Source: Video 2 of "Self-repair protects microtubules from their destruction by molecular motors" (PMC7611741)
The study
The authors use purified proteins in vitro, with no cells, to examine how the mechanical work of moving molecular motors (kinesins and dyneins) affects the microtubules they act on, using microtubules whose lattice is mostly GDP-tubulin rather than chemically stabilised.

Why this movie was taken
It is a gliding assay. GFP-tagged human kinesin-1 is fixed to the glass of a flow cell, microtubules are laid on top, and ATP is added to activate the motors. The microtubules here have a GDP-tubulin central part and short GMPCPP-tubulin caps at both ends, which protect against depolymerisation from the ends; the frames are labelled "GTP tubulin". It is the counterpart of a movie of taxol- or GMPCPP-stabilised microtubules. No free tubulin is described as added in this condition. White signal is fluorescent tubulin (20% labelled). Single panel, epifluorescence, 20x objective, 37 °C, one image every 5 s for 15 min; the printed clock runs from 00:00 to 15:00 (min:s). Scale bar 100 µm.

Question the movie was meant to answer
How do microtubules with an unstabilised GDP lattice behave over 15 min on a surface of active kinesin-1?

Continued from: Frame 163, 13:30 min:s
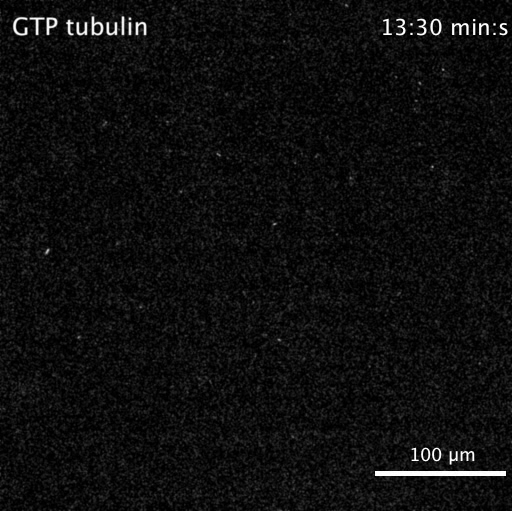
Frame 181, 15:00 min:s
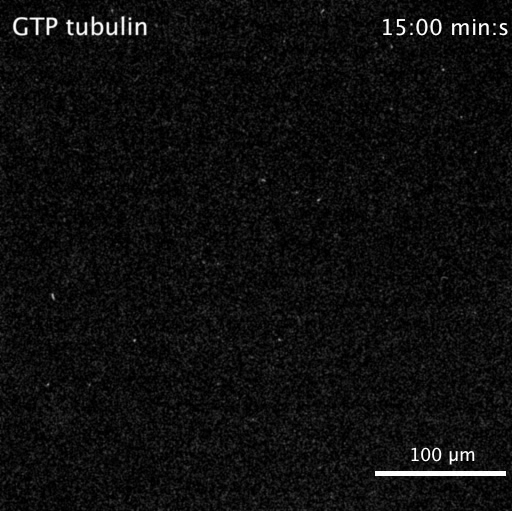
Kinesin-1 is still stepping normally at 15 min, but it has almost no GDP lattice left to carry. The last clear filament, still about 5 µm long, travels roughly 35 µm in 90 s (near 0.4 µm/s), tilting one way and then the other without shrinking. Several specks glide steadily in different directions at about 0.3–0.5 µm/s, while two others stay fixed, which rules out drift and suggests inactive or adsorbed contacts there. The moving specks persist, as expected for GMPCPP caps or very short microtubules, though their nucleotide state is not visible.

The long shafts were therefore not lost because ATP or motors failed. Some glided out, but several visibly disassembled from one end, one snapped mid-shaft and shrank from both sides of the gap, and others broke up after folding. Motor strain probably helped remove dimers or open breaks, exposing GDP-tubulin that no free tubulin could replace. This movie alone cannot separate that from spontaneous lattice or cap loss or light damage; motors that bind without stepping are the key comparison. In another capped-GDP assay without free tubulin, gliding microtubules were all gone within 30 min, whereas 85% survived when the motors were locked with AMPPNP [PMC13159159].

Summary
Surface-fixed kinesin-1 steps toward microtubule plus ends, so filaments slide minus end first. At 00:00 about a dozen or more long microtubules, roughly 10–20 µm, and many short pieces lie on the motors. They glide near 0.4 µm/s, a speed kept to 15:00; three synchronous jumps (into 00:25, 05:50 and 10:55) are probably gaps in recording. Motors also buckle filaments whose fronts jam. Some unfold and glide on (00:55–01:40); others stay packed.

The first failure comes just before 01:40, when a nearly stationary shaft loses its trailing third; the remainder shrinks from behind by 02:00. Others follow singly: one gliding freely at 02:00–02:15, two folded ones and a glider at 03:05–03:40, and one losing its leading side at 04:20–04:40. At 06:15 the longest shaft breaks visibly in mid-shaft and both pieces shrink from the gap. A folded one falls apart at 06:50, and another glider shrinks from behind at 08:00–08:25. After that, losses are mostly by gliding out, with one short filament disappearing at 13:20–13:30. GMPCPP caps probably guard intact ends, so a break or lost cap exposes GDP-tubulin, with no described free tubulin to replace losses. At 15:00 one 5 µm filament and moving specks remain.

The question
On active kinesin-1, GDP-lattice microtubules glide, bend and sometimes fold, then break or shrink one by one; few survive 15 min in view. The movie answers clearly that the population is not stable: objects longer than 8 µm fall from about 22 at 00:00 to 7 at 05:00, 2 at 10:00 and none by 13:20. The best evidence is the mid-shaft break at 06:15, then shrinkage far from any edge at 01:35–02:00, 02:00–02:15, 04:20–04:40 and 08:00–08:25. Gliding out cannot explain the emptying: in the study's companion movies, fields of taxol or GMPCPP microtubules keep about 100 long filaments throughout, and GDP-lattice filaments given free tubulin also persist.

It answers only partly why. One break is resolved, but dimer loss before it is not, and spontaneous lattice or cap loss and light damage remain possible here. Motor stepping is the likely driver: in a similar assay without free tubulin, 85% survived 30 min on motors locked with AMPPNP, whereas all gliding ones were lost [PMC13159159].

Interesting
First, folding has two outcomes. Shafts unpack by 01:05–01:40 and 05:25, but others disassemble from the folded state (03:05–03:40, 06:45–06:55). In other work, kinesin-driven buckling halved the population in about 4 min, against about 14 min for gliding, and breaks fell at high curvature [PMC13159159]. I am fairly confident of the pattern here, less of why some folds survive; tracking curvature and fold time at high magnification would test it.

Second, loss can start at the trailing side (01:35–02:15, 08:00–08:25), the leading side (04:20–04:40) or mid-shaft (06:15). Failure is therefore not just plus-cap loss, and at 06:15 an internal break with two intact outer ends is seen directly. Confidence is high for that case and moderate for the others, where a break near an end and a lost cap look alike; differently labelled caps and polarity marks would separate them.

Third, specks become scarcer although each failed microtubule could leave two caps. Short pieces may detach because few motors hold them; exit, bleaching or dim signal could also explain it. Confidence is low. Gliding pure GMPCPP seeds at different motor densities, with brighter caps, would test it.

